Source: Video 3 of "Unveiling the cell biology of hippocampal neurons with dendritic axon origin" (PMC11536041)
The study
The authors use dissociated hippocampal neurons from E18 rat embryos to study axon-carrying-dendrite (AcD) neurons, in which the axon emerges from a dendrite instead of the soma. The shared root of axon and AcD is called the stem dendrite.

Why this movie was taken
It is part of the description of how AcD neurons develop in culture. Two untreated neurons are shown side by side (A left, B right) in label-free phase contrast (40x). Both were classed as AcD neurons by MAP2 (dendrites) and ankyrin-G (axon initial segment, AIS) staining after filming; no stain appears here. Dishes carried a coordinate grid, probably the straight thick lines in view. Black arrow: cell body of the recorded neuron. Arrowheads: orange, precursor neurite (the early neurite being followed); white, axon; yellow, AcD; pink, stem dendrite. White arrow in A: AIS region. One frame every 3 h, from 6 to 120 h after plating (printed clock). Scale bars 50 µm.

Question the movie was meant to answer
How do the neurites of each neuron change over the first five days, and from where do the axon and the AcD arise?

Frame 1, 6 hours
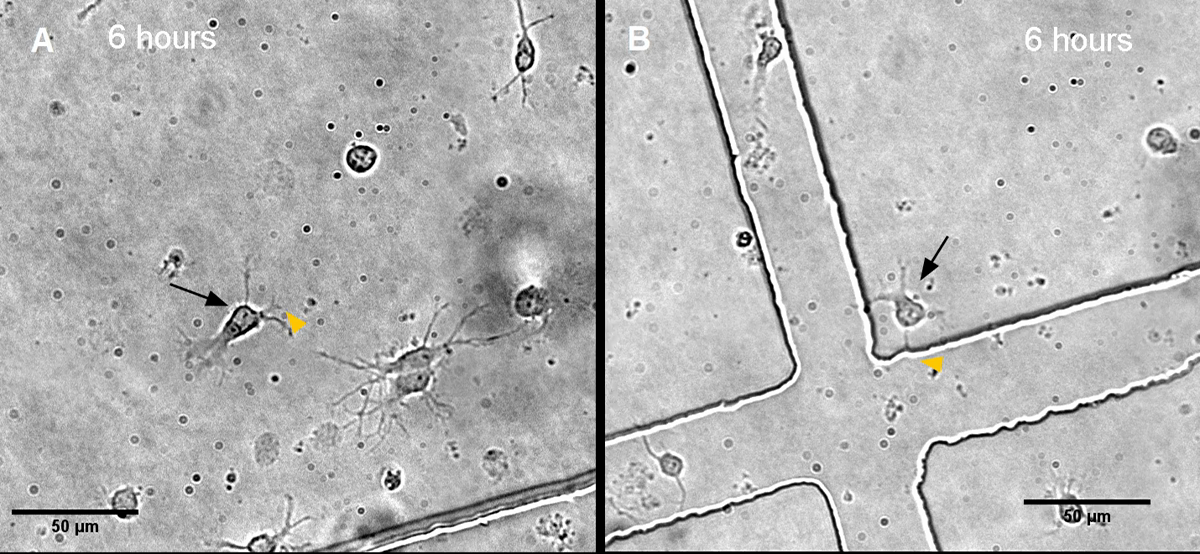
Freshly dissociated embryonic hippocampal neurons are rebuilding their polarity on a flat substrate, without the tissue that once guided them. In culture, such neurons are known first to extend several similar neurites, driven by actin-rich growth cones and stabilised by microtubules. One neurite then usually outgrows the others and becomes the axon, where ankyrin-G assembles the AIS that gates outgoing spikes; the rest mature into MAP2-rich dendrites. In AcD neurons, axon and dendrite share a stem, so input on that dendrite can reach the AIS without first crossing the soma. The movie asks how this shared root arises: from one early neurite that branches, for example, or from processes that start separately.

At 6 h both recorded neurons have attached and are in the early multi-neurite stage. Neuron A has sent out several short processes, including a splayed one opposite the followed precursor; neuron B has a rounder soma with a few fine neurites. Both precursors reach only about 15 µm, and neither is clearly dominant, so nothing in their shape yet reveals an axon or AcD. Two adjacent neighbouring cells already bear many branched neurites, so development is not synchronous across the dish. Some other cells remain round and neurite-free, perhaps poorly attached or dying.

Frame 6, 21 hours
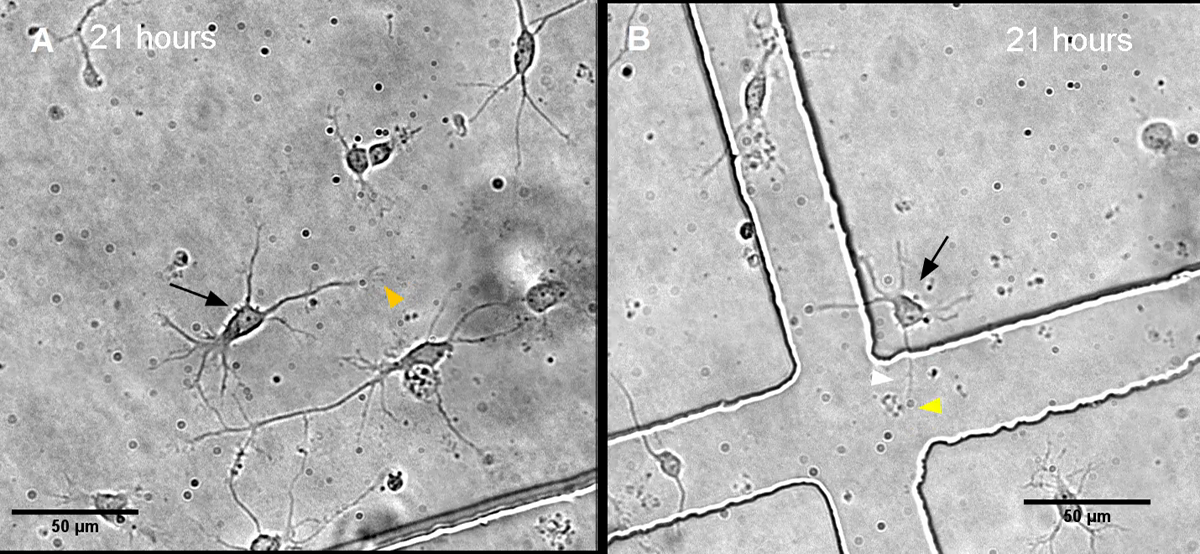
The two neurons now differ in how far the followed neurite has developed. In A several neurites stay level for half a day. The precursor lengthens at 2–3 µm/h, but at 18 h (about 40 µm) it is no longer than the upper or opposing neurite. It becomes the longest process only at 21 h (about 50 µm), as the longest opposing neurite shortens to under 30 µm. Such growth and retraction before one neurite is stabilised is known in these cells (PMC4805541). Another neurite beside the precursor meets a neighbour's process by 15–18 h and has let go by 21 h. The precursor still ends in a fine, splayed growth cone and carries no axon label, so its fate is open. In B the precursor stays short until about 12 h, then lengthens. An axon is marked on its shaft from 18 h, and the portion beyond is marked as AcD at 21 h. This fits the axon starting as a side branch of one early neurite, although the branch itself is barely resolved. Local actin protrusion followed by microtubule entry probably drives it. B's axon is not yet its longest process, as a neurite on the opposite side has also extended.

Of A's two adjacent neighbours, one grows an axon-like process of about 90 µm, while the other rounds up and fills with vacuoles, probably dying. One round cell above A proves viable: it appears as two cells by 9 h, probably by division, and sprouts neurites.

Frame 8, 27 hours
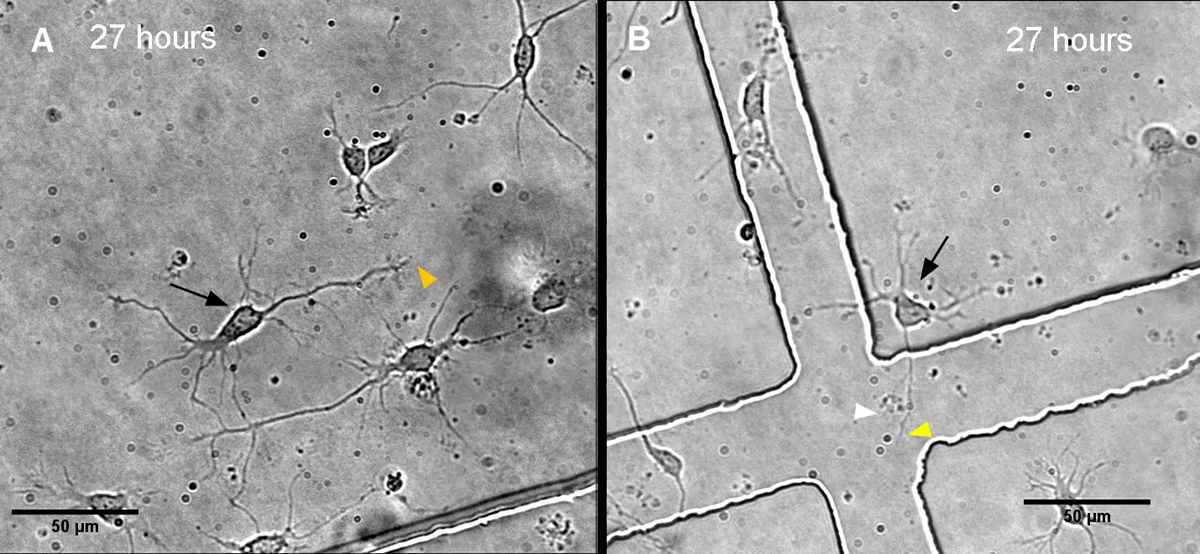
Neuron A is still testing more than one neurite, while neuron B keeps extending the neurite already marked as carrying an axon. A's precursor lengthens at about 2 µm/h to roughly 60 µm and stays its longest process, with a splayed growth cone and still no axon label. An opposing neurite grows too, from about 25 to 40 µm, mostly after 24 h, so the precursor does not visibly suppress its rivals. A's broad basal lamella resolves into separate neurites, probably as microtubules bundle within them, while its upper neurite thins and looks forked by 27 h.

In B the followed neurite advances about 10 µm. The AcD marker moves outward by 24 h, the axon marker only by 27 h, about 13 µm. If the markers follow growing tips, both arms extend in turn, but adjacent debris obscures the fork, so its position remains uncertain. B's upper neurite also lengthens, so growth is still shared among several processes.

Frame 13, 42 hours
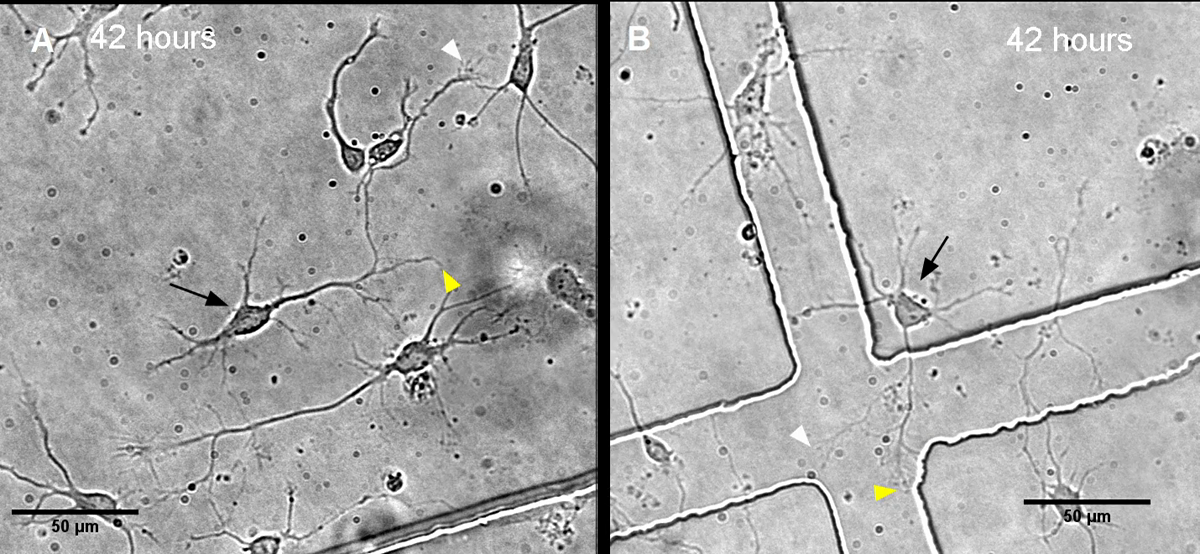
Neuron A now builds its axon as a side branch of the precursor, so both neurons are following the same route to a shared root. The fork is marked at 30 h and clear at 33 h, about 50 µm from the soma and 20 µm behind the tip, in a stretch the splayed growth cone occupied at 24 h. The tip itself continues as the AcD. The axon branch is still a stub of under 10 µm at 33 h, when a neurite descending from the neighbouring cell pair ends about 8 µm short of it; by 36 h one continuous strand joins them. The two probably met, so the axon's own growth is uncertain, and beyond the pair its marker lies along a neighbour's process. The AcD arm advances and retracts by up to about 15 µm, while the stretch below the fork thickens, as expected of a stem dendrite. A second side branch of about 20 µm leaves near the fork at 33 h and then shrinks.

A's opposing neurites shorten, mostly after 30 h. Yet its upper neurite thickens by 36 h, and a soma-side neurite reaches a neighbour at 36 h before withdrawing by 39 h. Any suppression of rivals is therefore partial, and resource competition would look the same.

B's fork is now clear, about 20 µm from the soma. The axon surges about 25 µm by 33 h then stalls, while the AcD lengthens about 20 µm by 36 h, supporting alternating growth.

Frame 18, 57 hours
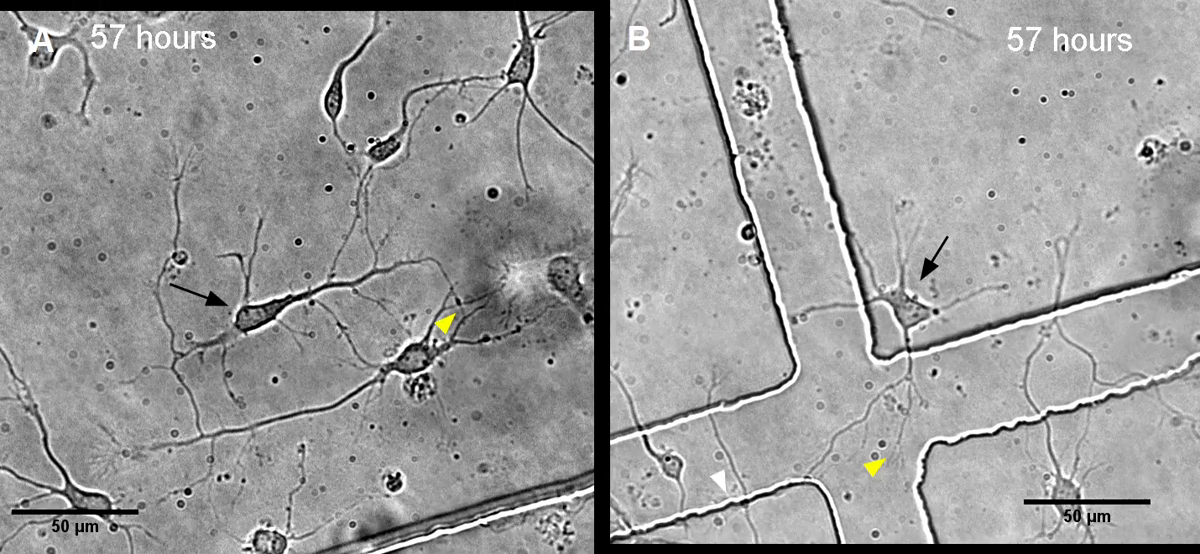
Neuron B alternates between its two arms and ends this interval favouring its axon. The AcD pulls back by 45 h, then a thin arm reaches the opposite grid edge at 48–51 h, almost 50 µm from the fork, while the axon marker barely moves. The AcD then withdraws roughly 10 µm to a splayed growth cone by 57 h, as the axon marker advances about 30 µm along the grid edge. Cargo and microtubules switched between the arms would explain this, although a twig from the axon touches the AcD at 48–51 h and may supply part of it. The axon also splits in two about 25 µm beyond the fork, and a third branch sprouts beside the fork by 45 h.

In A, the stem thickens and sprouts side branches. The AcD touches a neighbour's dendrite at 51 h, lets go by 54 h and touches it again at 57 h. The axon-linked strand remains continuous at 48 h, but by 51 h the mobile neighbouring cell lays a thick process beside it onto A's stem, about 13 µm short of the fork; this thins again by 57 h. The axon's own path is therefore hard to follow. A new process of about 80 µm crosses A's opposing neurite; it joins the neighbour's axon by 45 h, so it is probably that cell's collateral.

One neighbour of B loses its neurites and rounds up by 45 h, probably dying.

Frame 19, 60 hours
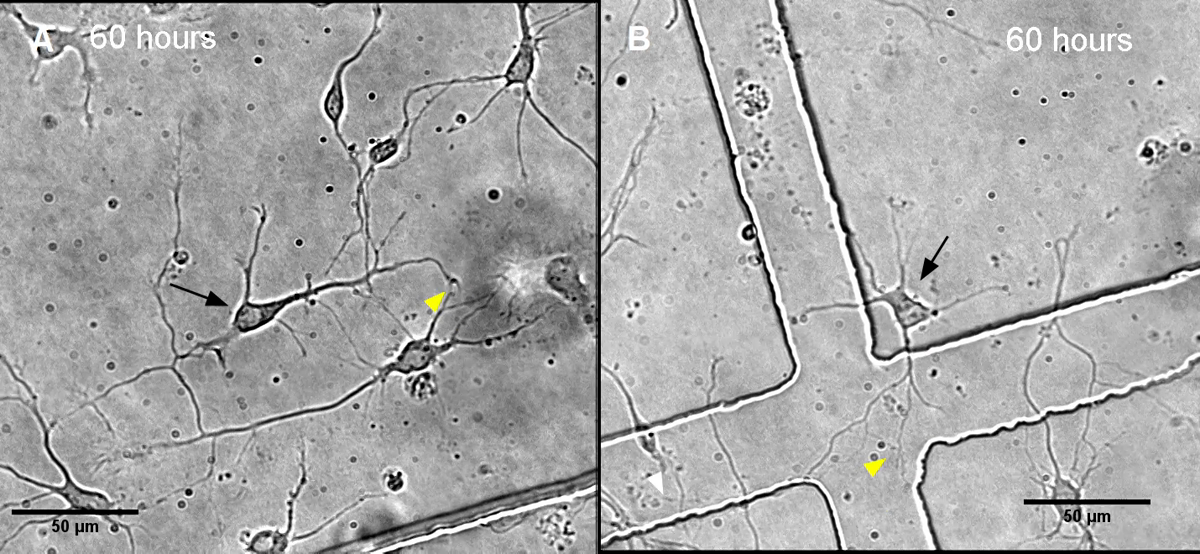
Neuron B keeps investing in its axon, while the AcD on the same stem changes little. The axon marker advances another 25 µm or so along the grid edge, about 8 µm/h, somewhat faster than its average since 51 h, whereas the AcD marker does not move and only a faint strand extends beyond it. This extends the bias noted earlier and fits growth supplies being steered at the fork into one arm. The axon now runs into a neighbour's territory, so its tip is hard to separate from that cell's processes. B's somatic neurites barely change.

In A, the AcD loses its forked end and pulls back several micrometres from the neighbour's dendrites, so that contact was not yet stable. The basal neurite shortens, while the upper one looks thicker, probably as microtubules consolidate within it. A side branch of the process crossing A's opposing neurite regrows to about 50 µm and again reaches a neighbour, a contact it had made at 54 h and lost by 57 h; the network around A is as exploratory as A itself.

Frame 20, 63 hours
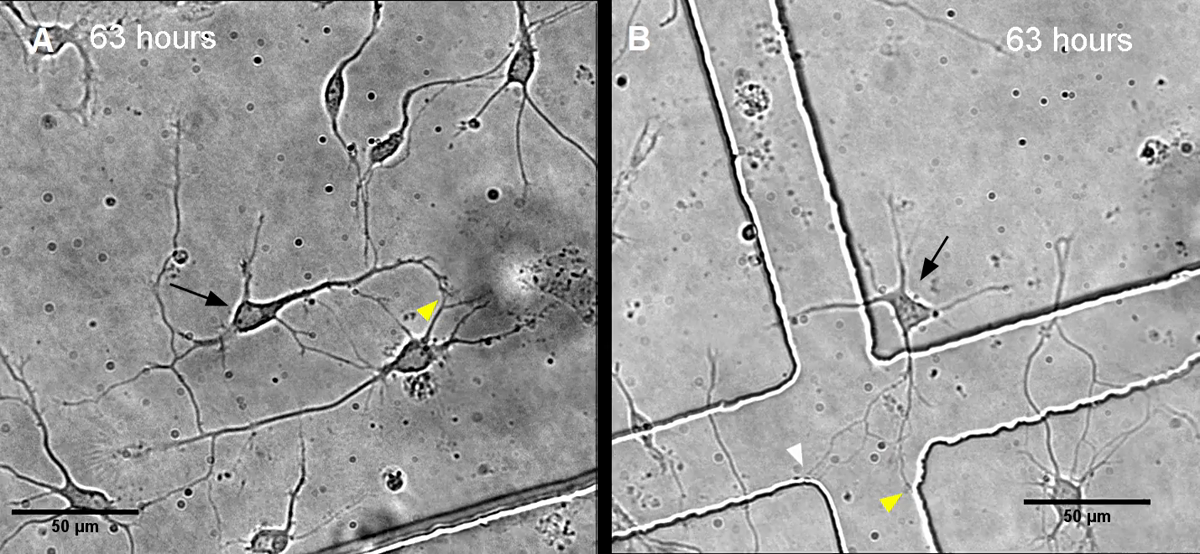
Neuron B reverses its growth bias: its AcD firms up and again reaches the opposite grid edge, its marker advancing about 15 µm, while the axon marker moves roughly 55 µm back toward the fork. The axon may have retracted, as growth cones do when adhesion or microtubule support fails. But the marker may have followed a neighbour's process or the grid edge before, so my claim of sustained axon investment at 57–60 h now looks unsafe. Fine side branches near the fork suggest the arborisation is still exploratory.

In A, the AcD meets the neighbour's dendrite again, so its contacts are made and lost within hours. The soma-side neurite next to the stem also regrows about 30 µm toward that neighbour's soma, although the neighbour may supply part of the link. The mobile cell elongates and its descending processes thin and lose side twigs, leaving only a slender contact with A's short axon branch. The large cell at A's far side turns granular and loses its outline, probably dying, though flattening is possible.

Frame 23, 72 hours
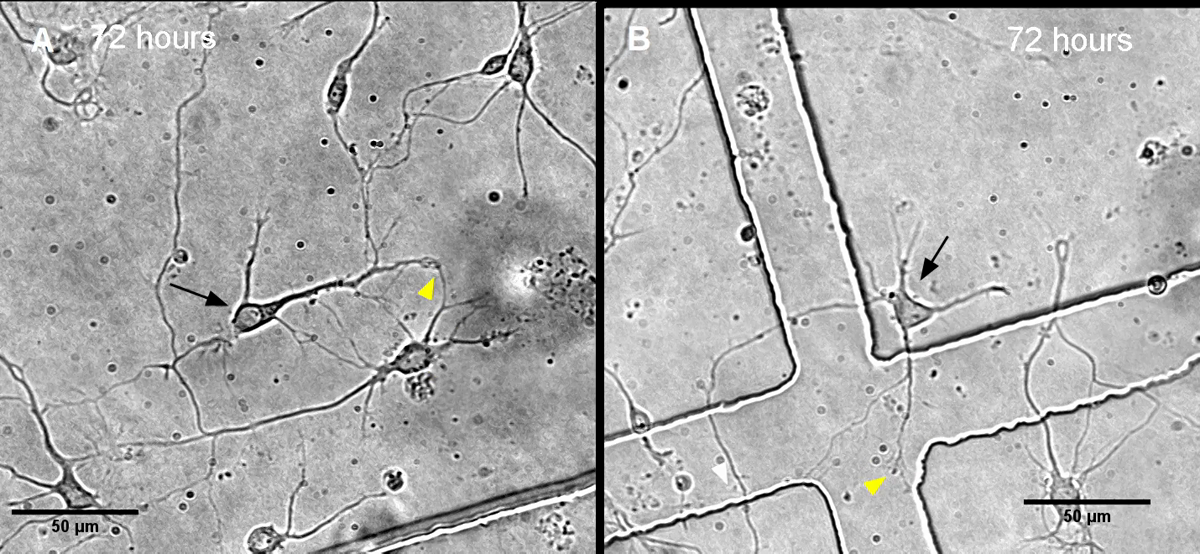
Both AcD arms are still reversible at three days. In A, the AcD slides past the neighbour's dendrite through 69 h, then withdraws about 15 µm by 72 h into a blunt, swollen end. A thin strand still joins it to that dendrite: either a retraction fibre or the dendrite's own extension. Failed adhesion with actomyosin contraction would explain so quick a pullback. The stem stays thick, so the instability is confined to the distal arm.

The mobile cell travels some 50 µm back to the large neuron's soma, mostly by 69 h, leaving slender trailing processes that keep the link to A's short axon branch. Its soma probably translocated along an existing process.

In B, the axon marker moves out about 65 µm by 69 h, then back about 35 µm, while the AcD holds and retracts about 10 µm by 72 h. A fine strand along the grid edge accompanies the outward swing, but it meets a neighbour's process, so these swings may still be reassignments. B's opposing somatic neurite joins a neighbouring process by 69 h; the neighbour's branch can be followed growing toward it from 63 h, so the neighbour probably made the contact.

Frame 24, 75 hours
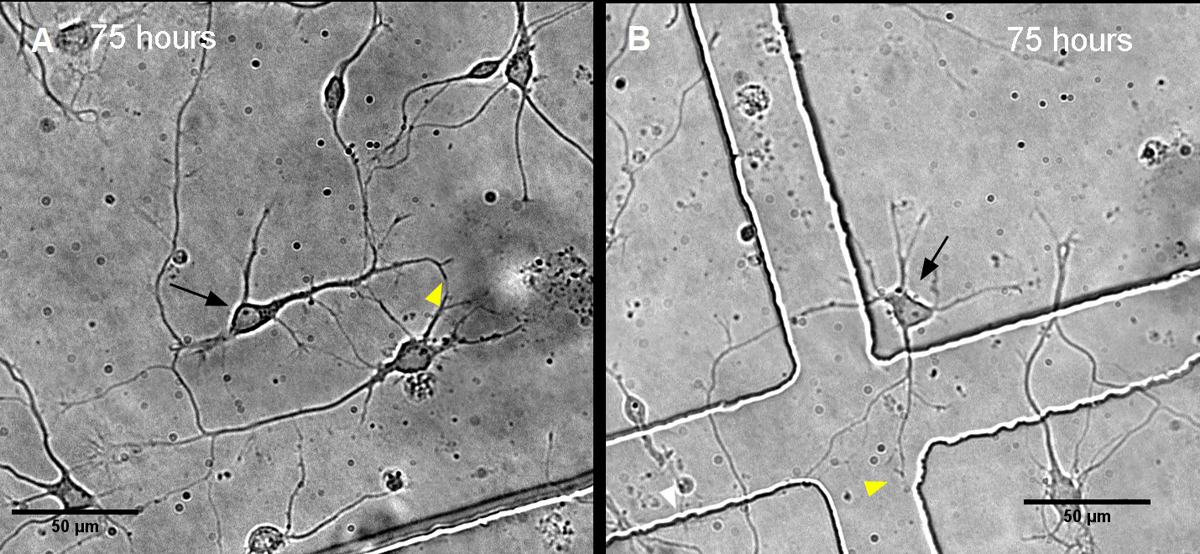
Neuron A's AcD recovers from its retraction, while the fork on the stem is remodelled. The blunt, swollen tip smooths into a slender arm that curves continuously into the neighbour's dendrite, with only a short spur left at the bend. The AcD probably regrew along the strand that had stayed attached, which favours a surviving adhesive contact over lasting withdrawal, although the dendrite may supply part of the bridge.

The base of A's axon thickens, so the stem now curves smoothly into it and the AcD leaves as the thinner arm. More microtubules entering the axon could do this; tension from the attached process could also reshape the fork. A stem side branch reaching the neighbour's soma also thickens, while the mobile cell stays put.

In B, the AcD changes by a few micrometres at most. The axon marker moves about 20 µm outward, but onto a debris-lined stretch where no tip is resolved, so growth remains unproven. An upper-side somatic neurite thins and appears to stretch toward a neighbour's process.

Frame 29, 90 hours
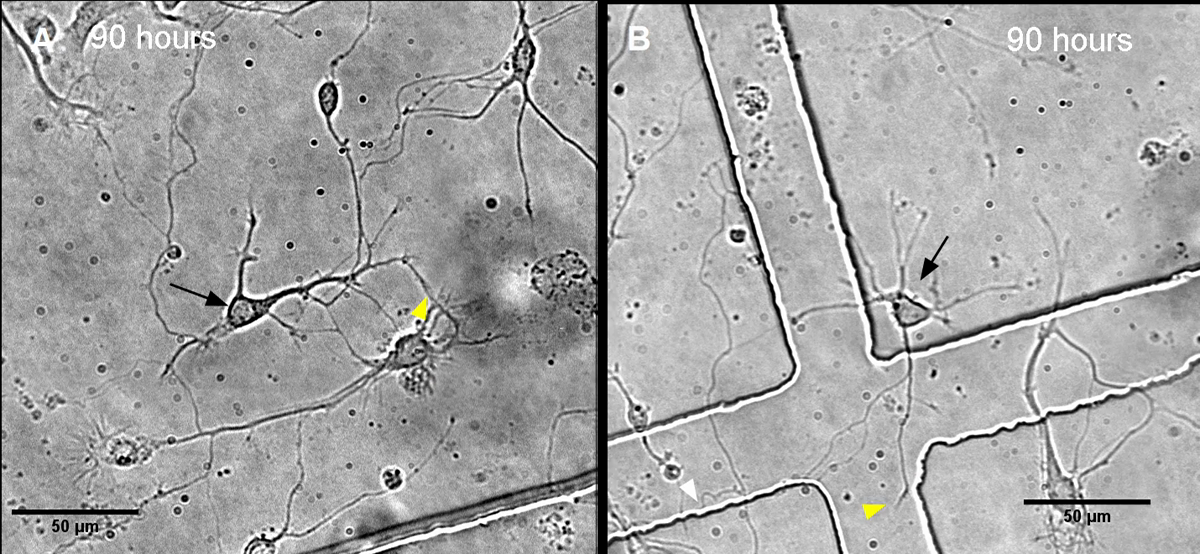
A's AcD still forms and breaks contacts while its stem stays put, so the root is stable before its dendritic arm is. The arm advances past the neighbour's dendrite by 78 h, shortens, then at 87 h pulls back about 20 µm to a splayed stub, leaving an open gap, and bridges it again by 90 h. Weak adhesion against actomyosin tension probably drives this cycle, though the dendrite may help rebuild the bridge. The full separation means my earlier "surviving adhesive contact" was not durable.

In B, the AcD cycles too: it reaches out about 7 µm at 81 h, shortens about 15 µm by 87 h, then extends about 20 µm by 90 h. The axon marker swings out, returns by 81 h, shifts out about 13 µm by 84 h and then stays, suggesting a stalled axon or a corrected assignment.

Around A, the mobile cell glides past the large soma and out of view. A lower neighbour loses its neurites and rounds up by 81 h, probably dying; by 87 h a spiky-edged body sits on the adjacent growth cone, possibly that cell displaced. An upper neighbour's neurite grows toward A's opposing side.

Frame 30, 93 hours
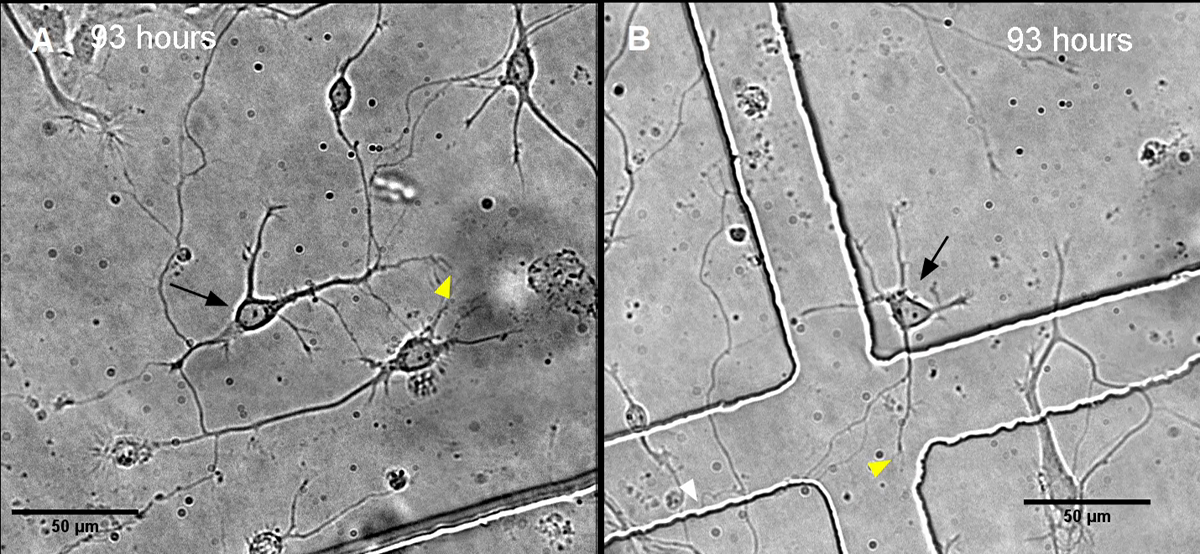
Both AcDs lose ground again, and in B a somatic neurite withdraws with it. B's AcD pulls back about 20 µm, cancelling its recent gain, while its side-directed somatic neurite shortens from about 36 to 15 µm and ends in a thick, splayed tip. The neurite on the opposite side stays, so the withdrawal is not cell-wide. A neighbour's process near B sprouts side twigs and looks split at the same time, so a shared cause such as medium or imaging stress is possible, although independent actomyosin-driven retraction would look alike. B's axon marker holds.

In A, the bridge to the neighbour's dendrite breaks again: the AcD ends in two or three fine tips short of it, and the neighbour's looped dendrite has gone, so both partners probably gave way. The stem remains thick up to the axon fork, with fewer side branches. A's upper and basal neurites thicken, probably through microtubule consolidation.

